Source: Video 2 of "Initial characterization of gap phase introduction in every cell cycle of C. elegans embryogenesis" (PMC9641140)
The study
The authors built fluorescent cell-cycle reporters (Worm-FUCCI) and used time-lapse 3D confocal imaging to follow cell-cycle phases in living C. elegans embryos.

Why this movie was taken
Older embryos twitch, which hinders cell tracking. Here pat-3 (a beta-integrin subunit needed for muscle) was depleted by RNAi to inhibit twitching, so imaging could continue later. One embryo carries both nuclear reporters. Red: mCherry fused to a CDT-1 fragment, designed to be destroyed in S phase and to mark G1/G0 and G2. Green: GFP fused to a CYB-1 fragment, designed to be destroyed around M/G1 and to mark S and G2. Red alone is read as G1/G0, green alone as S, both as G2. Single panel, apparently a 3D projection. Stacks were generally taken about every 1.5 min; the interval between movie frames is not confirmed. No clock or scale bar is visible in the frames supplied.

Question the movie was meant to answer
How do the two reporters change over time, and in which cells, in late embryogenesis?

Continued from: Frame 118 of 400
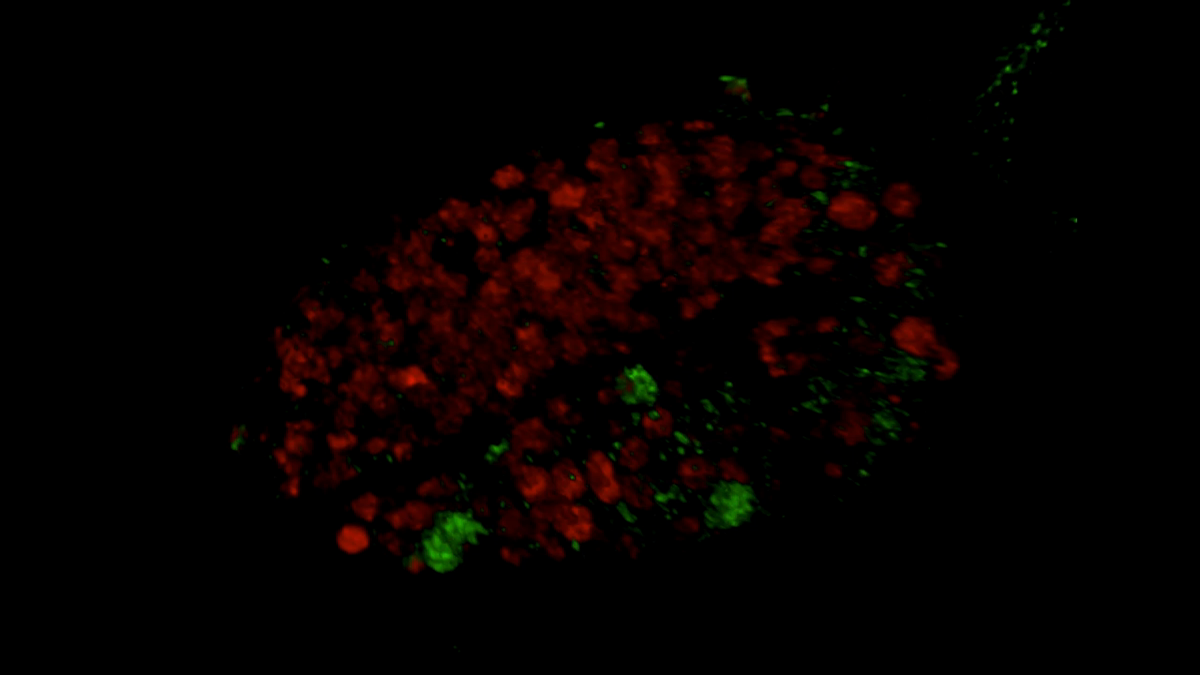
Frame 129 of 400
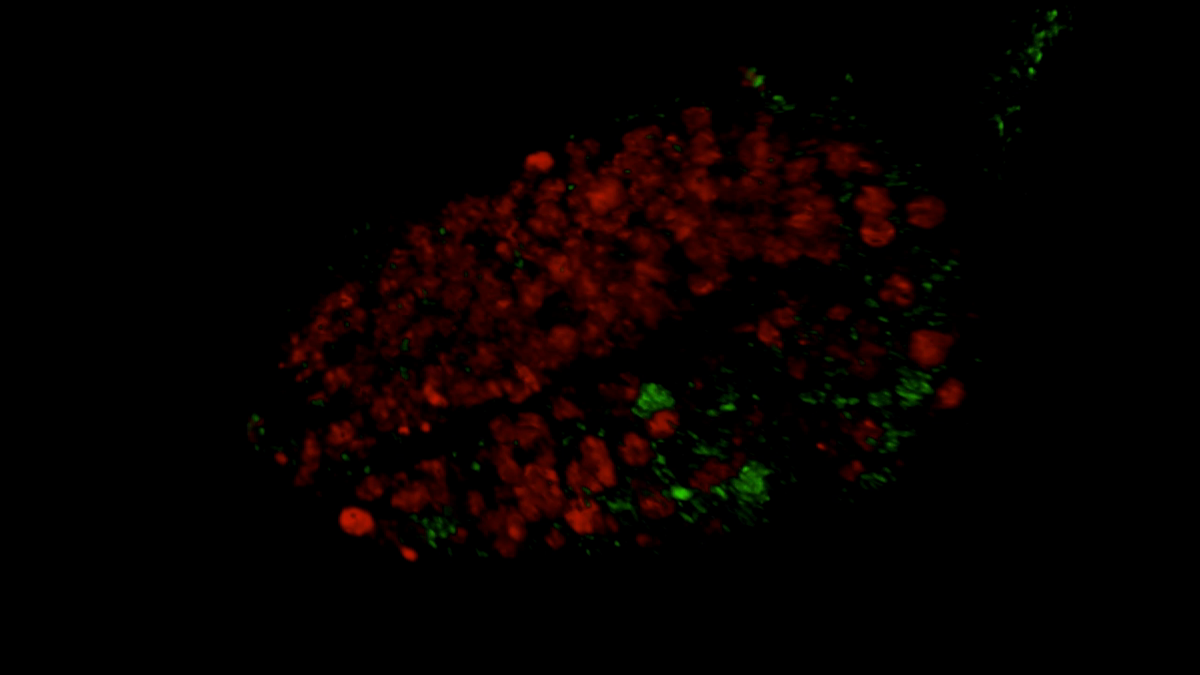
The last strongly CYB-1-positive tail cell is now clearing its reporter, following its smaller companion. Its nucleus begins compact and bright, becomes irregular, then shrinks to a patch of grains. Continued signal in the inner trunk and flank nuclei, despite some dimming, argues for local loss rather than bleaching alone. APC/C-driven proteolysis is likely, but no daughter nuclei or replacement CDT-1 signal identify a completed division; reporter dispersal after envelope opening, or cell death, remains possible.

The inner trunk nucleus loses its small CDT-1 patch early and remains CYB-1-positive beside a distinct CDT-1 nucleus, strengthening the overlap explanation over a switch to double-positive G2. Both trunk cells are still delaying cyclin-B-type destruction.

At the body bend, one large CDT-1 nucleus resolves into two without visibly passing through a CYB-1-positive state. Two G1/G0 cells separating fits better than division. Elsewhere, head and tail cells hold G1/G0, and the fold changes little.

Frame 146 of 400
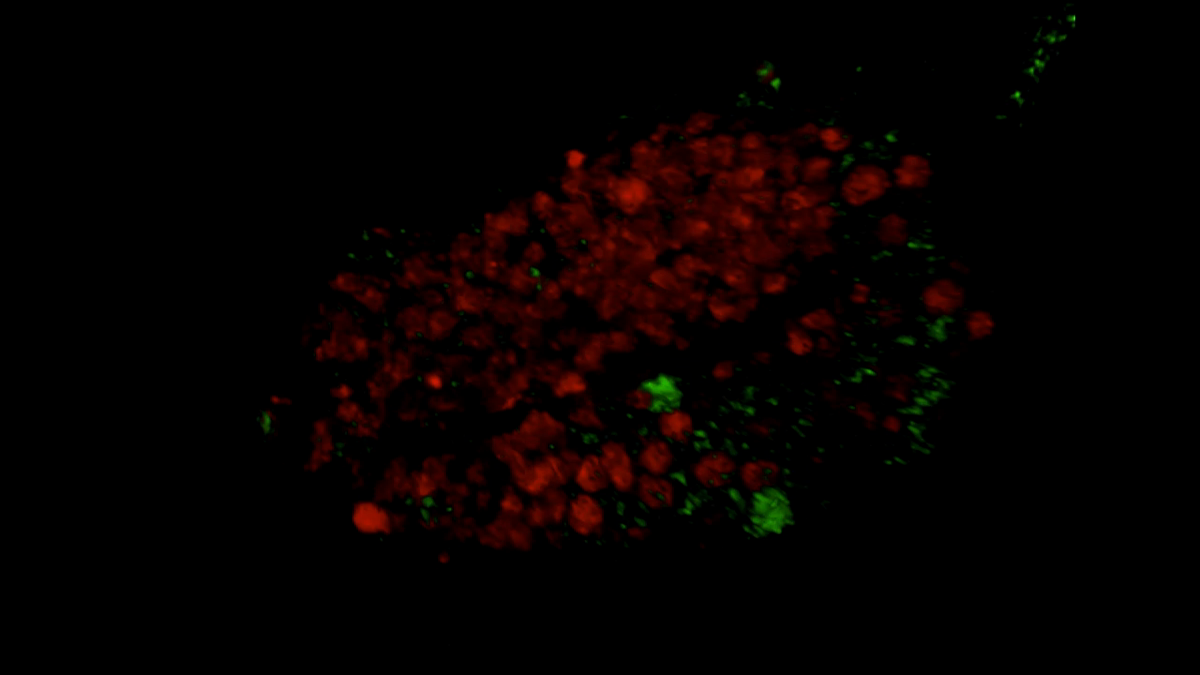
Two cells hold out while the rest of the embryo stays in G1/G0. The inner trunk and flank nuclei retain strong CYB-1 reporter without visible division, so their earlier dimming was probably a detection change rather than the start of destruction. The flank nucleus becomes rounder and fuller as it shifts outward, through reporter gain or a better view. In other work the two primordial germ cells, Z2 and Z3, arrest in G2 beside the gut. That is one guess, as are late-dividing gut cells, but CDT-1 signal expected in G2 is still missing.

The tail's last CYB-1 patch dwindles to a few specks, completing its reporter loss without identifiable daughters.

At the bend, the two CDT-1 nuclei that had separated overlap again, further weakening division as an explanation. Bend nuclei shift headward and those in the tail form a clearer row, so tissue still moves. Some have dark centres, probably nucleoli, and lie among granules, which suits gut.

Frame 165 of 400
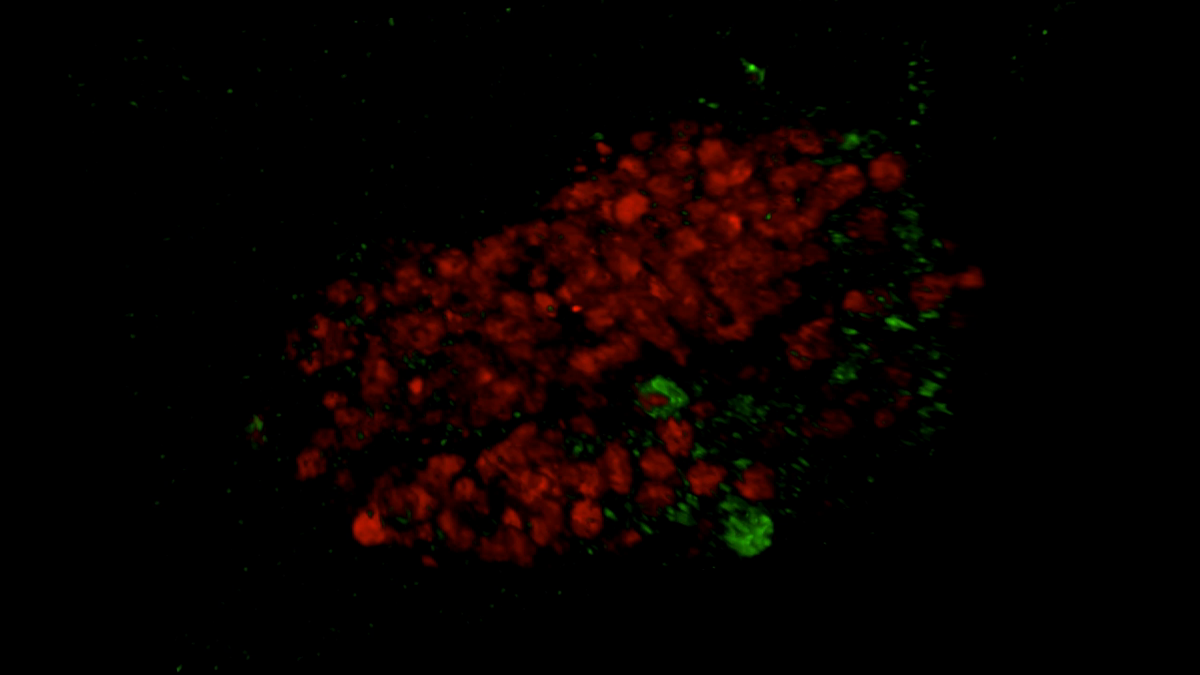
The two remaining CYB-1-positive cells are still holding short of cyclin-B-type destruction. The flank nucleus stays large, round and grainy, and the inner trunk nucleus keeps its reporter; neither breaks up or yields daughters. By the end, CYB-1 signal curves around a CDT-1 patch that had sat at the inner nucleus's edge all along. That patch stays small and never fills the nucleus, so an overlapping neighbour still fits better than a switch to double-positive G2. The two nuclei lie about a fifth of the embryo's length apart, with CDT-1 nuclei between them. That is wide for Z2 and Z3, which normally lie side by side, so it weakens the guess without excluding it.

Everywhere else, head, bend and tail cells stay in G1/G0, and none visibly regains CYB-1. The slightly brighter CDT-1 signal at the end is embryo-wide, so probably better detection.

The tail tip makes no headward progress; it has held almost the same position since about frame 105, and the fold keeps its shape. Embryos lacking PAT-3 are known to arrest near twofold [PMC3419604], so this is probably that stall.

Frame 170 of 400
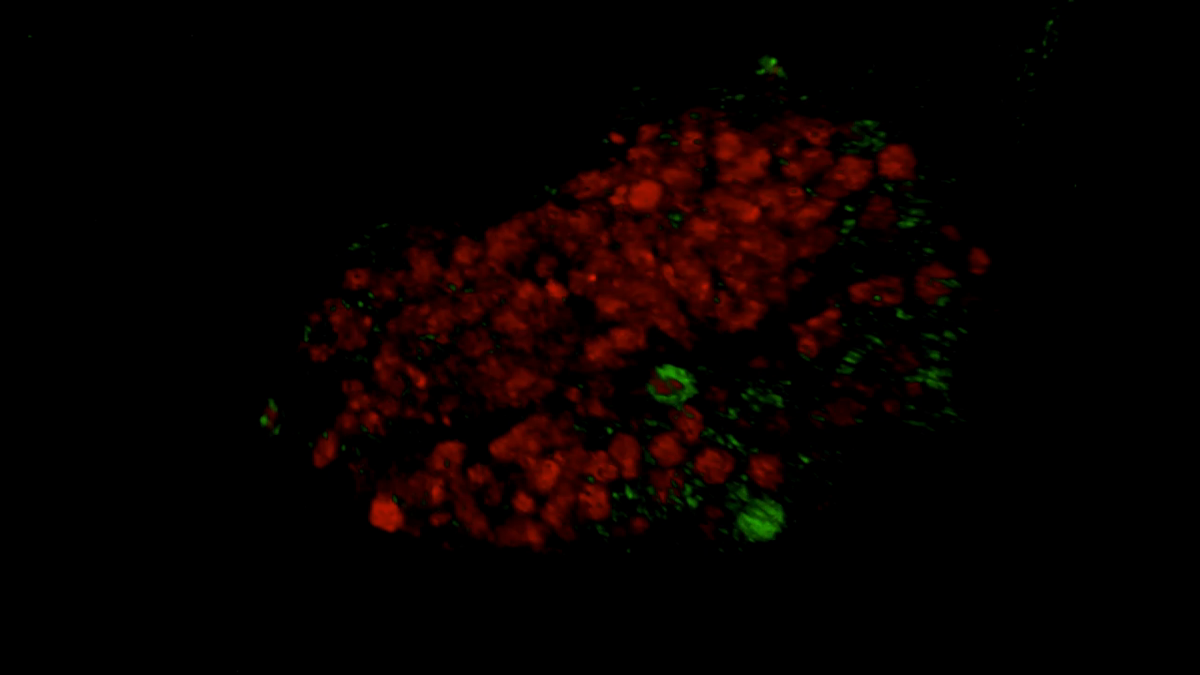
The embryo holds its state: two CYB-1-positive cells still have not undergone cyclin-B-type destruction, while the rest stay in G1/G0 with no nucleus visibly regaining CYB-1. The flank nucleus remains a single grainy body without fragmenting or forming daughters.

The inner trunk cell is the informative one. Its CYB-1 reporter forms a shell, sometimes incomplete, around a CDT-1 patch that stays with it throughout. A chance overlap is therefore less secure than I suggested. Both signals could belong to one cell, with each reporter in a different compartment, though a closely attached neighbour seen in projection would look the same. A large nucleolus excluding CYB-1 could explain the hollow, but not the CDT-1 signal by itself. G2 remains possible, not shown.

Head, tail and both CYB-1 cells shift back and forth together, so this is displacement of the whole embryo rather than elongation or twitching. The fold keeps its shape, slightly extending the possible stall near twofold.

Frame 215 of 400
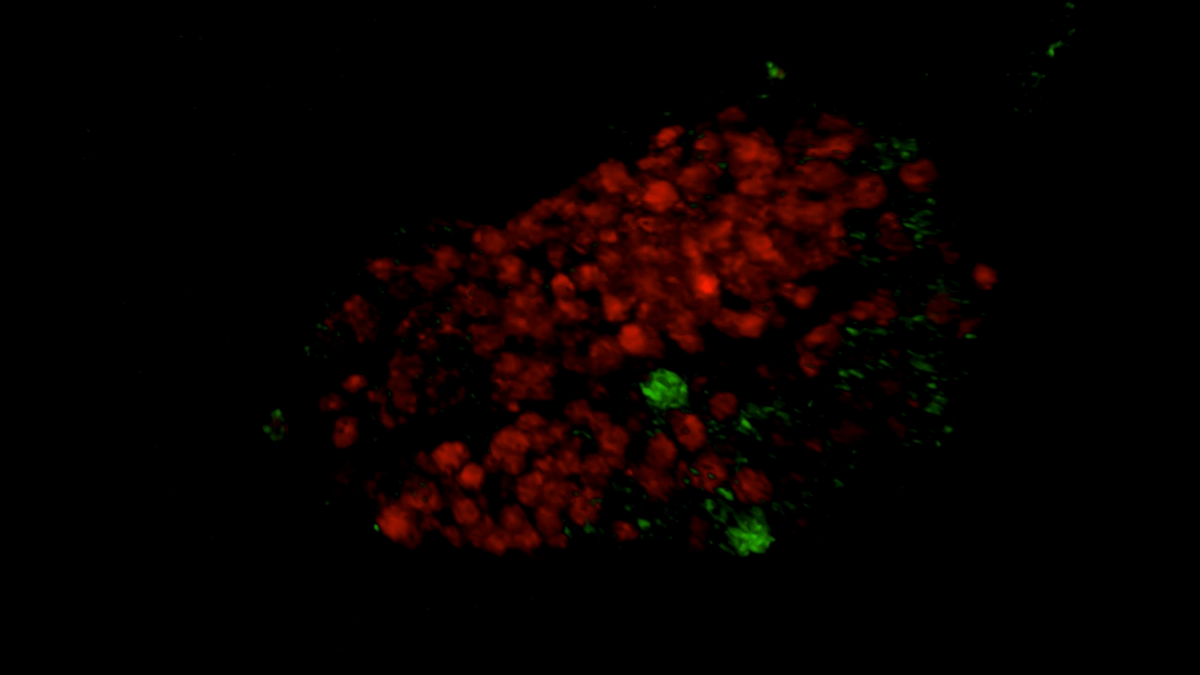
The inner trunk cell turns out to carry only the CYB-1 reporter, so its apparent mixed state came from a neighbour. The CDT-1 patch slides across the nucleus, pokes out at its edge and disappears beside a CDT-1 nucleus already there, leaving a filled, grainy CYB-1 disc. This corrects my suggestion that one cell held both signals in separate compartments: overlap is now much the better explanation. The cell formally reads as S phase, but such long retention still allows a G2 arrest in which CDT-1 reporter is weakly expressed or undetected.

The flank cell becomes more irregular and grainy but stays whole, so neither cell shows division or CYB-1 destruction. All other cells hold G1/G0, which makes lasting exit increasingly likely for most.

The tail tip draws back slightly rather than advancing, ending about 7% closer to the inner trunk cell by frame 195, which strengthens the case for a PAT-3-dependent stall near twofold. Nuclei still shuffle locally. One head nucleus becomes compact and strongly CDT-1-positive; condensation in a dying cell is possible, but so is a clearer view.

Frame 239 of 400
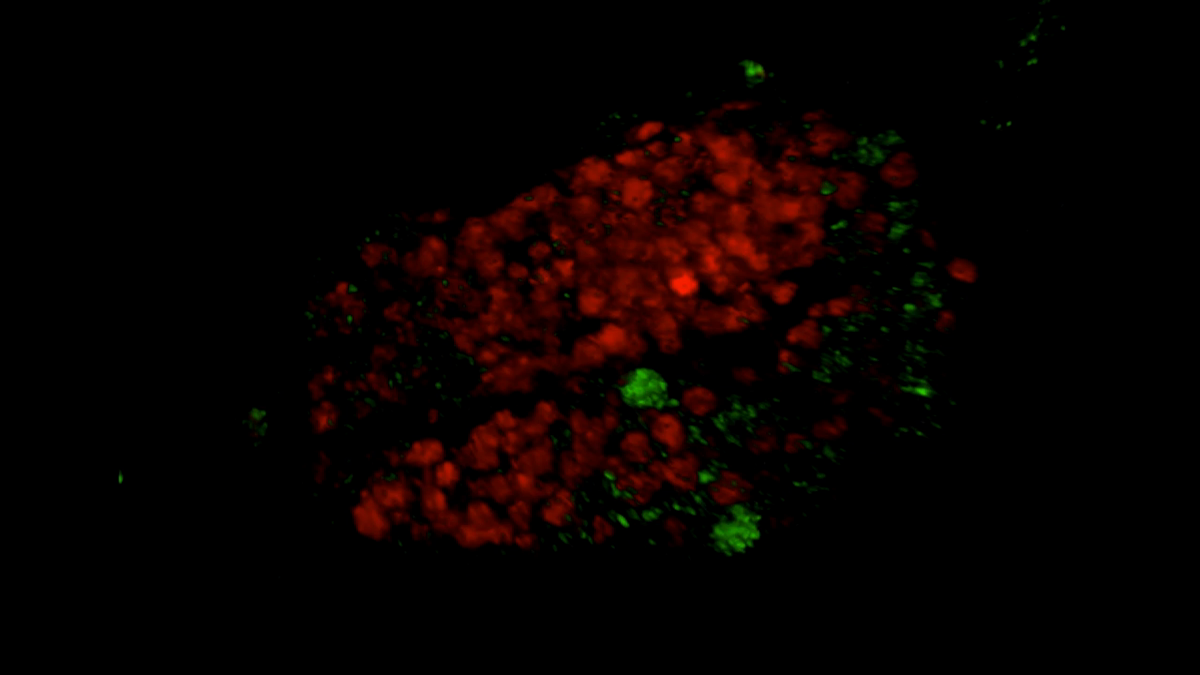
The embryo stays in its two-state pattern, almost all G1/G0 with two exceptions, and body shaping has not resumed. The tail tip keeps the same distance from the inner trunk cell, and the head, fold and both CYB-1-positive cells drift together, so the stall near twofold now looks lasting. That fits loss of PAT-3: in other work, elongation past this stage needs attached, contracting muscle.

Both exceptions keep their CYB-1 reporter without breaking up or dividing. The inner nucleus remains a filled disc with its CDT-1 neighbours clearly outside it, supporting the overlap correction. It is also visibly larger than those neighbours, as expected of a cell that skipped the final divisions and perhaps holds replicated DNA, though size alone cannot separate S from G2.

The strongly CDT-1-positive head nucleus becomes lobed and dimmer, then compact and bright again. A dying cell would be expected to shrink and be cleared, so its persistence weakens but does not exclude that reading.

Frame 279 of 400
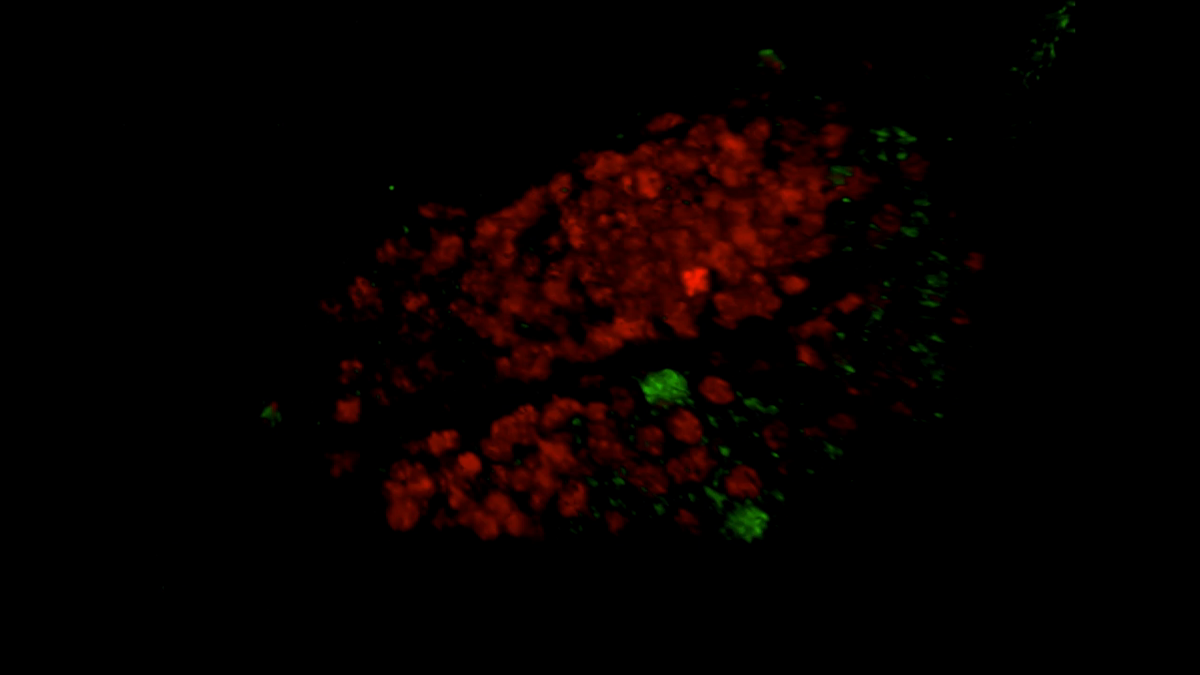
The embryo has settled: its cell-cycle pattern and body shape both hold. CDT-1-positive nuclei still fill head, bend and tail, and none regains CYB-1. The two exceptions also remain whole. The inner trunk nucleus flattens and turns streaky, but it never disperses or divides beside its unchanged CDT-1 neighbour.

I should qualify "lasting exit": this state probably mixes differentiated cells with quiescent precursors. In other work, most larval blast cells wait in G1 until the hatched worm feeds, held partly by the CDK inhibitor CKI-1. The reporters cannot separate the two, but they do make the CYB-1-retaining pair unusual.

The tail tip gains no ground on the trunk cells, and recognizable tail nuclei keep their neighbours, extending the stall expected without PAT-3. The whole embryo only drifts slightly.

The strongly CDT-1-positive head nucleus changes outline but persists. Corpses are normally engulfed fairly quickly, so death becomes still less likely. The final dimming affects both reporters and the granules, so it is probably reduced detection.

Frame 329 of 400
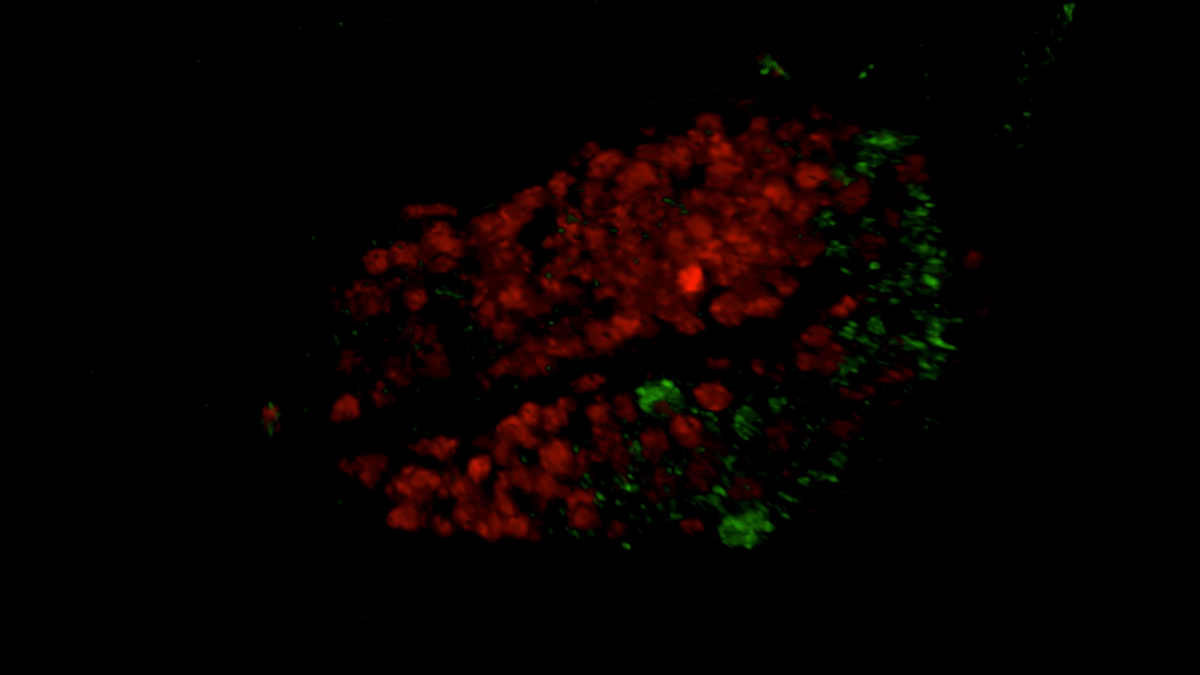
The gut is probably still differentiating, although the cell cycle and body shape are static. Fine specks in the CYB-1 channel brighten through the trunk and around the body bend, their summed signal at the bend rising by roughly half, while neither CYB-1-positive nucleus brightens, so higher detection alone does not explain it. Lysosome-related gut granules, known to be autofluorescent, fit best. Their visible number rises much less, and in other work granules form early and then keep their number and size through embryogenesis [PMC13617980], so existing granules are probably gaining fluorescent content. A few specks cluster into faint roundish patches beside the inner trunk cell and in the bend. Reporter returning in gut nuclei is possible, but the patches are too grainy to call re-entry into the cycle.

Both exceptional cells stay undivided. The inner nucleus ends somewhat dimmer and notched by a CDT-1 patch beneath it, as when a neighbour overlapped it before, so this is not evidence of reporter destruction or G2. Other nuclei hold G1/G0, including the strongly CDT-1-positive head nucleus, now compact again, which further weakens the dying-cell idea.

The tail still gains no ground, consistent with the PAT-3 stall: elongation has stopped, but gut maturation apparently has not.

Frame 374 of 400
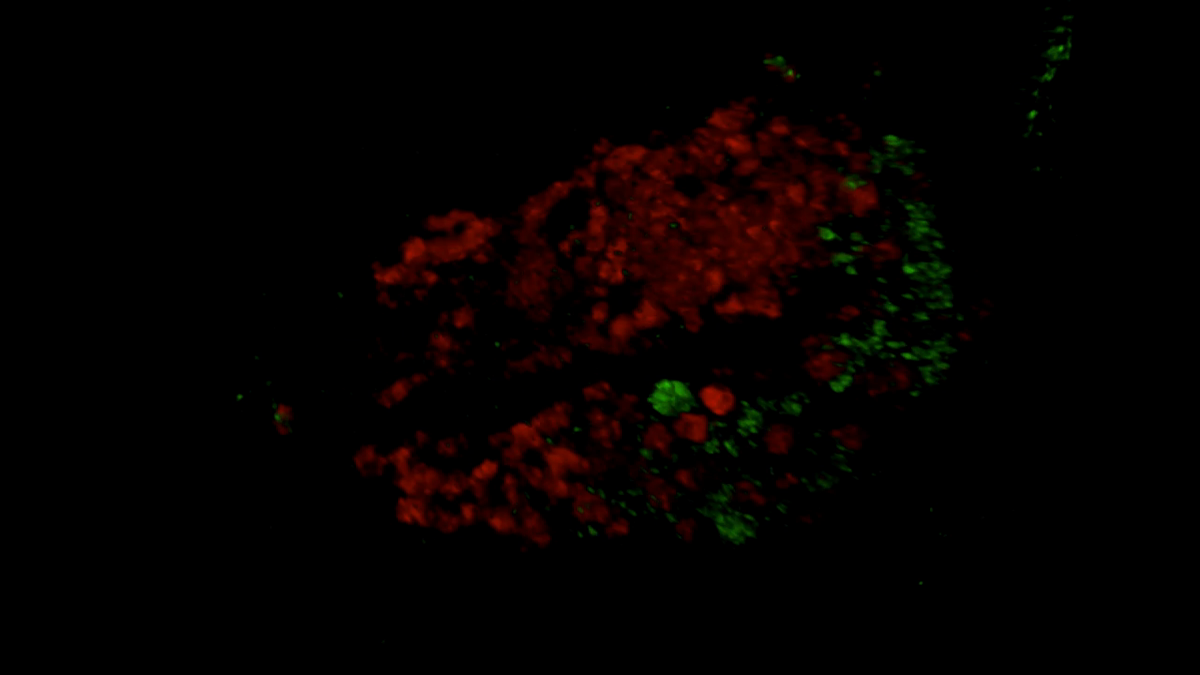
The embryo keeps its G1/G0 state and its fold, but the head now moves on its own. Near the end its foremost CDT-1 nucleus jerks inward at frame 372, is back at 373, and jerks in again at 374, by roughly a twentieth of the embryo's length each time, while the tail tip stays nearly still. Whole-embryo drift cannot explain this, and such quick reversal suits contraction better than slow rearrangement. Residual body muscle after incomplete PAT-3 depletion and pharyngeal muscle are both possible sources.

The strongly CDT-1-positive head nucleus fades progressively and is no longer distinct by the end. It gains no CYB-1, so S-phase entry is not supported. Its neighbours dim too, but less, so late clearance of a dying cell regains some weight; movement deeper is an alternative.

The inner trunk nucleus is again a filled CYB-1 disc as its CDT-1 notch comes and goes, confirming overlap. The flank nucleus ends faint and speckled, but it dimmed and recovered midway, so I would not call this proteolysis. The roundish patches in the trunk have broken into specks, favouring gut granules over cell-cycle re-entry.

